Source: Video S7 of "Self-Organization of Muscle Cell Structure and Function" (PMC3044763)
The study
The authors culture ventricular myocytes from 2-day-old neonatal rats on micropatterned adhesive islands that force single cells into set shapes (triangle, square, circle, stair-step). They compare the internal organization and contraction of these cells with a computational model, to test what the cell's boundary shape does.

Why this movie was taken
It is part of the contractility experiments. To let shaped cells shorten rather than contract isometrically, the islands (fibronectin-coated) were made on soft polyacrylamide gels, about 3 kPa. This movie shows one live myocyte on a triangular island; companion movies show square and circular cells. It is a single panel of differential interference contrast (DIC) images: grey relief shows the cell outline and surface texture, with no fluorescent marker. Images were acquired at 21.7 frames per second, about 46 ms apart, and cover one beat cycle. The clock at top left is in milliseconds, from 0 to 369 ms in the usable frames. Scale bar 10 µm.

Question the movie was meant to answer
How do the outline and interior of a triangular myocyte change during one beat, and where in the cell?

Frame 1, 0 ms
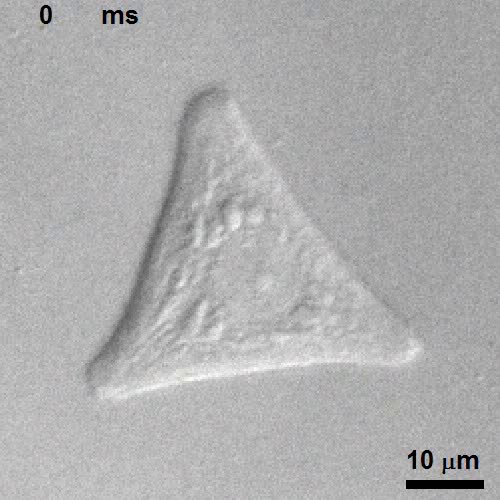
This is a single neonatal rat ventricular myocyte spread over a fibronectin triangle about 42 µm on a side. Integrin adhesions, which in shaped cells generally concentrate at the corners, anchor its myofibrils to the soft gel. In a beat, depolarization opens L-type calcium channels, and the calcium entering (with more released from the still immature sarcoplasmic reticulum) binds troponin and lets myosin pull on actin. Pumps and the sodium-calcium exchanger then clear the calcium and the cell relengthens. At about 3 kPa the gel should yield, so force can appear as shortening, and the movie tests whether the triangle directs where that happens.

The myocyte is probably at rest between beats, though one frame cannot prove it. Its corners reach out fully, while the two sides meeting at the lower-left corner bow slightly inward, as expected of a cortex under steady tension between anchored corners. Elongated ridges run beside one of these sides and converge on that corner; they are probably myofibril bundles with mitochondria packed between them, since DIC cannot identify either and no sarcomeres are resolved. The smooth central oval with a small spot is probably the nucleus and a nucleolus, with granular organelles crowded around it.

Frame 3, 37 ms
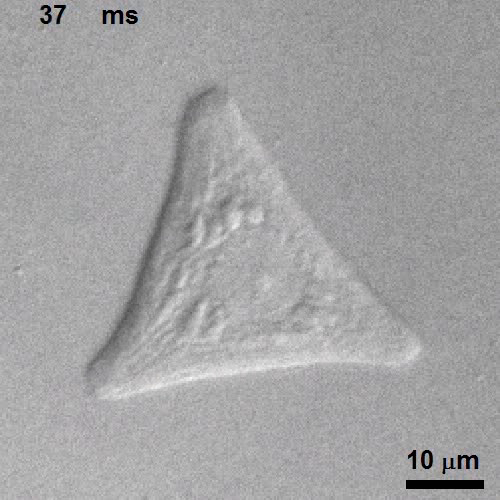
The myocyte has not visibly begun to shorten. All three corners hold their places, the inward bow of the sides meeting at the lower-left corner is unchanged, and the bright granules above the nucleus stay where they were. The ridges running to that corner look slightly crisper, but they have neither shifted nor bunched together, so this is no more than image noise or a small focus change and not evidence of sarcomeres pulling.

This supports, without proving, the earlier reading that the cell is at rest: the steady tension in its cortex and myofibrils balances the pull of the gel. The membrane may still be polarized, or it may already have fired. In cardiac myocytes, force lags depolarization while calcium rises and binds troponin and enough crossbridges attach to stretch the elastic structures in series. DIC shows neither voltage nor calcium, so these two cannot be separated here.

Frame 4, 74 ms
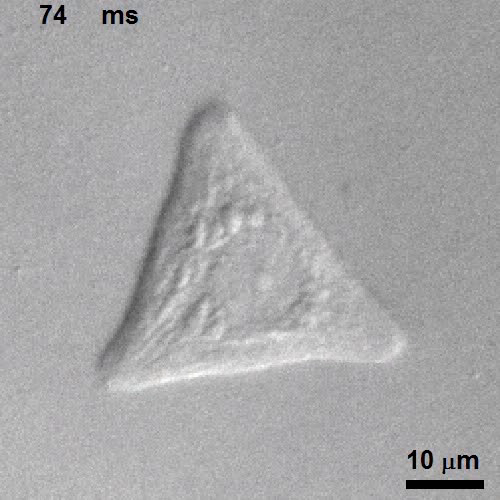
The myocyte has begun its systolic shortening, which supports the earlier reading of rest. All three corners move inward by roughly 1.7 to 2 µm within 37 ms, shortening each side by about 7 to 8%. The interior shortens with them: granules above the nucleus come about 0.4 µm closer to it, and texture around the nucleus draws together by 4 to 5%. Only the nucleolus-like spot holds its place, so the cell contracts toward its middle rather than sliding across the gel.

Probably calcium has now activated enough crossbridges for myofibrils spanning the cell to overcome the gel's resistance. Bundles running between corners would concentrate their pull there. The middles of the two bowed sides hardly move, so these sides look straighter even as tension presumably rises: their ends are drawn inward.

Relief beside the nucleus and above the lower side looks sharper, perhaps because the shortening cytoplasm thickens, though focus could contribute. The corners probably carry the gel with them: a companion map of gel beads, apparently under this same cell, shows the gel drawn inward at the three corners during systole. Local slippage is not excluded here.

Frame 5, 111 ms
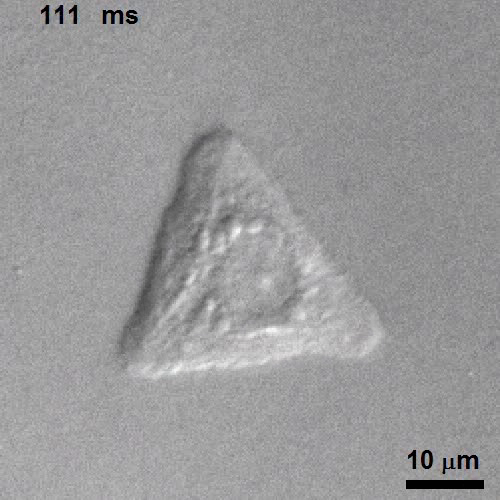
The myocyte is in the fast phase of systole. Each corner travels another 3 to 3.5 µm inward, nearly twice its previous step, leaving the sides near 33.5 µm, about 21% below rest. Probably more crossbridges are cycling as calcium activation spreads along the thin filaments, and the gel yields rather than holding the cell isometric.

The whole interior now contracts, not just the corners. Granules along each arm move inward by amounts that grow with their distance from the nucleus, and features around the nucleus close in almost as strongly, to about 16 to 18% below rest; the granules above it move 1 µm toward it. The nucleolus-like spot stays put because it lies where these inward movements meet. The middles of the sides shift by about 1 µm or less, so shortening is strongest along the three arms, as expected if myofibrils join the corners.

The lower margin has become rippled, and the opposite side is ridged near the right corner. Membrane and cortex there are probably folding over shortened myofibrils. The border of the nuclear oval stands out more clearly as the region narrows, perhaps because cytoplasm of nearly constant volume thickens around it; DIC does not measure height.

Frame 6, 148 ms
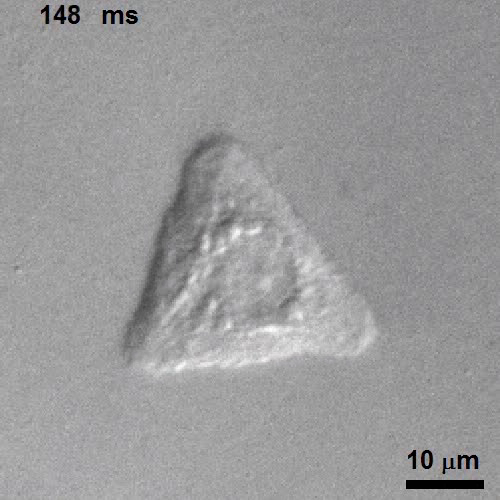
The myocyte is still shortening, but much more slowly, so it is nearing peak systole. Each corner moves inward by only about 0.7 to 1 µm, roughly a quarter of its previous step, leaving the sides near 32 µm, about 25% below rest. All three corners slow together, as expected if they share one cell-wide activation and pull on one another.

The slowing probably reflects a force balance: as the gel is stretched further its elastic pull rises, and more heavily loaded crossbridges cycle more slowly. Shorter sarcomeres also generate less force, and calcium may already be falling; an outline alone cannot separate these causes.

The interior slows in step. The granules above the nucleus gain only about 0.2 µm, and the texture around the nucleus is now about 20% contracted, nearly as much as the sides. The perinuclear region is therefore compressed along with the arms, although the nucleolus-like spot has not moved. The folds along the lower margin persist, consistent with membrane and cortex staying slack over contracted myofibrils. No relengthening is visible yet.

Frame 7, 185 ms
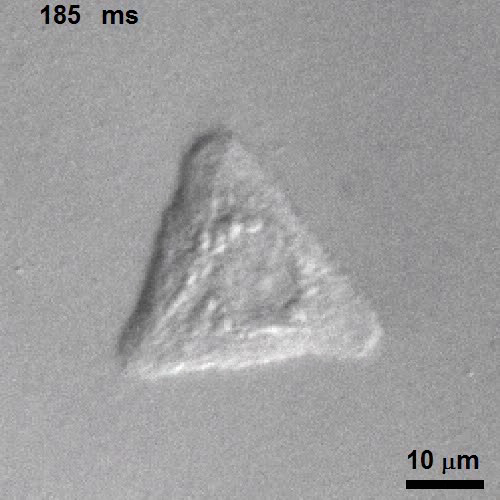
The myocyte has passed peak systole and begun to relengthen. All three corners now move outward by a similar 0.6 to 0.8 µm, returning the sides to about 33 µm, some 22% below rest. Peak shortening therefore fell close to 148 ms, within the spacing of these frames. The corners reverse together and almost equally, as expected of one cell-wide decline in activation.

Probably SERCA and the sodium-calcium exchanger are lowering calcium, so it leaves troponin and fewer crossbridges replace those that detach. Stretched gel and compressed elastic structures such as titin can then push the corners back. This first outward step is much smaller than the fastest inward one, fitting crossbridges that still resist recoil.

The interior reverses too: granules above the nucleus move about 0.4 µm away from it, and those farther along each arm move more, while the nucleolus-like spot stays put. The ridges running to the lower-left corner extend with it, and the lower margin there smooths as slack is taken up; the fold near the right corner persists.

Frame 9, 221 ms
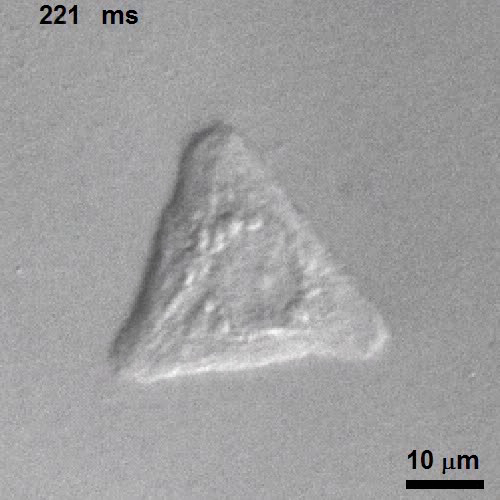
The myocyte keeps relengthening, and it does so steadily rather than springing back. All three corners move outward by roughly 0.8 to 1.1 µm, a little more than in the previous step, bringing the sides to about 35 µm, still some 18% short of rest. Recoil remains about a third as fast as peak shortening. This fits gel and cytoskeletal elasticity pushing against a falling but nonzero crossbridge population, with calcium removal and crossbridge detachment probably setting the pace; viscous drag within the cell could also slow it.

Relaxation retraces contraction in space: the corners move most, the middles of the sides shift only 0.2 to 0.3 µm, and the nucleolus-like spot stays put. The two sides meeting at the lower-left corner therefore regain some of their inward bow as their ends are drawn apart. The granules above the nucleus move about 0.3 µm away from it, in proportion to their distance, so the compressed region around the nucleus is re-expanding with the arms. The indentation near the right corner persists, so membrane and cortex there have not yet fully unfolded.

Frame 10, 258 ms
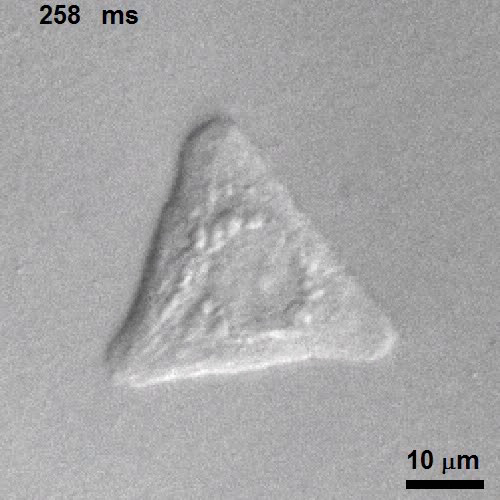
The myocyte keeps relengthening at a similar or slightly higher pace. Each corner moves outward by another 0.9 to 1.1 µm, bringing the sides to about 37 µm, some 13% below rest. Simple viscous recoil should slow as the gel and compressed elastic structures unload. The maintained speed instead favours ongoing loss of crossbridges, probably as calcium is still being removed, so resistance and restoring force fall together. Viscous drag may still contribute.

The interior extends in a graded way. Toward the upper corner, small granules partway along move outward by roughly 0.5 µm, about half as far as the corner, while those nearer the nucleus move about 0.2 to 0.3 µm and the nucleolus-like spot hardly shifts. Movement that grows with distance in this way means that relengthening is spread along the arm and through the region around the nucleus, as expected if sarcomeres along its length extend, rather than confined to its tip.

The lower margin straightens, and its indentation near the right corner becomes shallower, so membrane and cortex there are now unfolding.

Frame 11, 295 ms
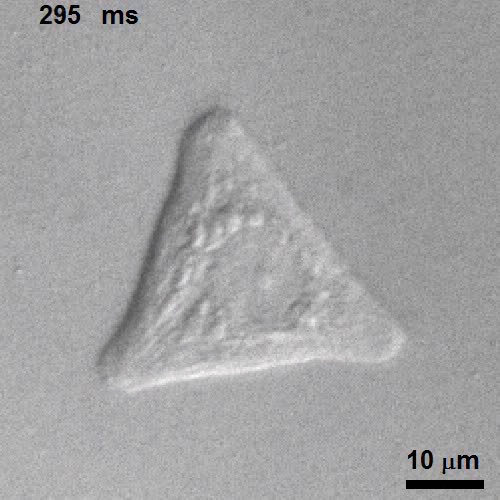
The myocyte is still relengthening at a maintained rate. Each corner moves outward by about 0.8 to 1.1 µm, lengthening the sides to nearly 39 µm, so almost two-thirds of the shortening has been recovered. The recoil has not slowed even though the gel and compressed elastic structures have unloaded further, which again favours a continuing loss of crossbridges over purely passive viscous recoil.

The region around the nucleus shows its largest re-expansion so far: its contraction falls from about 10% to 5% while the nucleolus-like spot barely moves, and the granules above it move outward by about 0.4 µm. The graded extension seen toward the upper corner also appears toward the lower-left one, where granules between it and the nucleus move 0.3 to 0.5 µm cornerward. Probably sarcomeres are lengthening along all the arms and around the nucleus together.

The indentation near the right corner blends into a smooth inward curve of the lower side. Cortical slack there is mostly taken up, and the margin is regaining its resting bow. Relief along the opposite side softens, perhaps because the spreading cytoplasm thins, though focus could contribute.

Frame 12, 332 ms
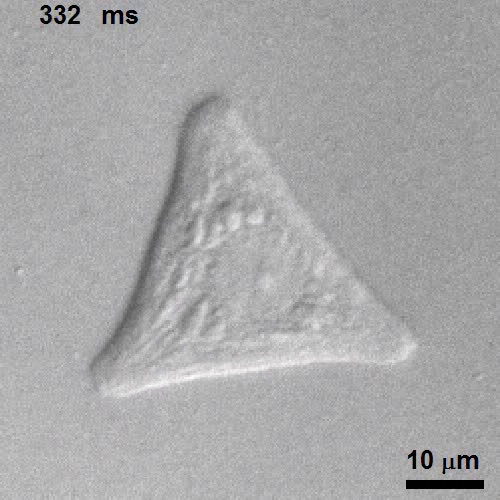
The myocyte is in late relaxation, and the recoil of its corners has quickened instead of tapering off. They move outward by roughly 1.1 to 1.7 µm, about equally at the upper and right corners and least at the lower-left one, compared with 0.8 to 1.1 µm before. The sides reach about 41 µm, within 3 to 4% of rest.

This quickening is confined to the outer ends of the arms. Features around the nucleus re-expand less than in the previous step, and granules partway toward the lower-left corner move only 0.1 to 0.2 µm. A uniform, cell-wide fall in crossbridge resistance would speed the whole arm, so the outermost contractile units, or the membrane and adhesions at the tips, are perhaps letting go later than the centre. In isolated myofibrils, fast relaxation begins when a few weaker sarcomeres suddenly lengthen (PMC7932984); whether that happens here is a guess, since no sarcomeres are resolved.

The nucleolus-like spot stays put. Relief beside the granules above the nucleus is drawn into longer ridges aligned with that arm, consistent with myofibrils extending, though focus may contribute. The sides meeting at the lower-left corner have regained their smooth inward bow, and the last indentation near the right corner is almost gone, so the anchored cortex is again stretched between corners.

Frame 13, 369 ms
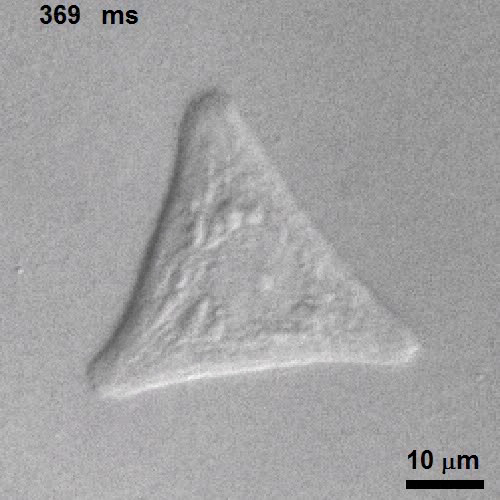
The myocyte is nearly back at its diastolic shape, and its recoil is finally tapering. The corners move outward by only about 0.4 to 0.6 µm, roughly a third of the previous step, bringing the sides to about 42 µm, within 2% of rest. Probably few cycling crossbridges remain and the gel and titin are almost unloaded, so little resistance or restoring force is left. Complete rest is not shown, because the corners are still moving.

The nucleolus-like spot and the granules above the nucleus hardly move, so the middle of the cell has finished re-expanding while the tips are still creeping out. The ridge beside those granules looks more continuous, probably an extending bundle, though focus could contribute.

Over this beat, shortening took about 75 to 110 ms and relengthening at least 220 ms, consistent with calcium removal and crossbridge detachment being slower than activation. The corners' return to within about 0.4 µm of their starting positions favours elastic gel deformation over lasting adhesion slippage. In this cell the corners moved most and the side middles least, while the interior, including the region around the nucleus, shortened and recovered with the arms.

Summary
A neonatal ventricular myocyte contracts when calcium frees troponin-regulated actin for myosin. Myofibrils then pull through integrin adhesions on the soft gel, and relaxation follows as calcium is removed and crossbridges detach. DIC shows neither calcium nor sarcomeres, so these causes are inferred.

The cell held its resting triangle at 0 and 37 ms, with sides of about 42 µm. Shortening was under way by 74 ms and fastest between 74 and 111 ms, and sides reached a minimum near 32 µm (about 25% shorter) near 148 ms. All three corners moved inward together, the interior contracted around a nearly still nucleolus-like spot, and the margins rippled, probably as slack membrane and cortex folded.

By 185 ms the corners were moving outward. Their steps grew slightly from about 0.7 to 1 µm by 295 ms, rose to 1.1 to 1.7 µm at 332 ms and tapered by 369 ms, with the cell almost back to its starting outline. This favours elastic gel deformation over lasting slippage. Times follow the printed clock; the stated 21.7 frames per second would make every interval about a quarter longer.

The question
The movie answers this largely for the outline and partly for the interior. Between 0 and 148 ms each corner moves inward about 6 µm. A uniformly shrinking triangle would also move its corners most, but its side middles would move over 2 µm; here they move roughly 0.5 to 1.5 µm, so the bowed sides straighten. The frames from 185 to 369 ms show the reverse.

Inside, granules move inward in proportion to their distance from the nucleolus-like spot. Texture is about 20% contracted at peak both around the nucleus and along the arms, so shortening is distributed through the cell, not confined to its corners. Sarcomere shortening is unresolved.

A companion gel-bead map, whose outline matches this cell, shows the gel drawn inward at the three corners and then pushed back. Its steps sum to about 2 µm against 6 µm for the corners here, so gel yielding is supported but may not account for all corner travel; smoothing, bead depth or another beat could also explain the gap. A companion square cell also shortens throughout its interior, whereas a circular one shortens less, and less near its nucleus. One cell per shape cannot prove that shape causes this.

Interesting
1. The corners do not slow as gel recoil should weaken, and at 332 ms they speed up while the region around the nucleus re-expands more slowly. Late release at the ends of the arms may explain this better than a uniform loss of crossbridges. The companion bead map shows no matching late burst. Moderately sure of the kinetics, unsure of the cause, with one beat and coarse sampling. Test: image sarcomeres, calcium and beads together at higher speed, slow SERCA, and vary gel stiffness.

2. The nucleolus-like spot stays still, yet features around the nucleus close in by about 20% along both axes. The spot lies where the inward movements meet, so its stillness does not show a rigid nucleus. In adult rat myocytes the nucleus shortens less than the sarcomeres around it (6.6% against 11.4%, PMC12611788). Sure of the surrounding contraction; DIC cannot tell whether the nucleus itself shrinks in outline and thickens. Test: label chromatin and myofibrils, image in three dimensions, and disrupt nucleus-cytoskeleton links.

3. An indentation in the lower margin near the right corner persists through early relaxation and smooths out only around 258 to 332 ms. It may mark where a myofibril bundle ends or the cortex is locally attached. Fairly sure it persists; its origin is a guess. Test: follow successive beats with membrane, α-actinin and vinculin labels.

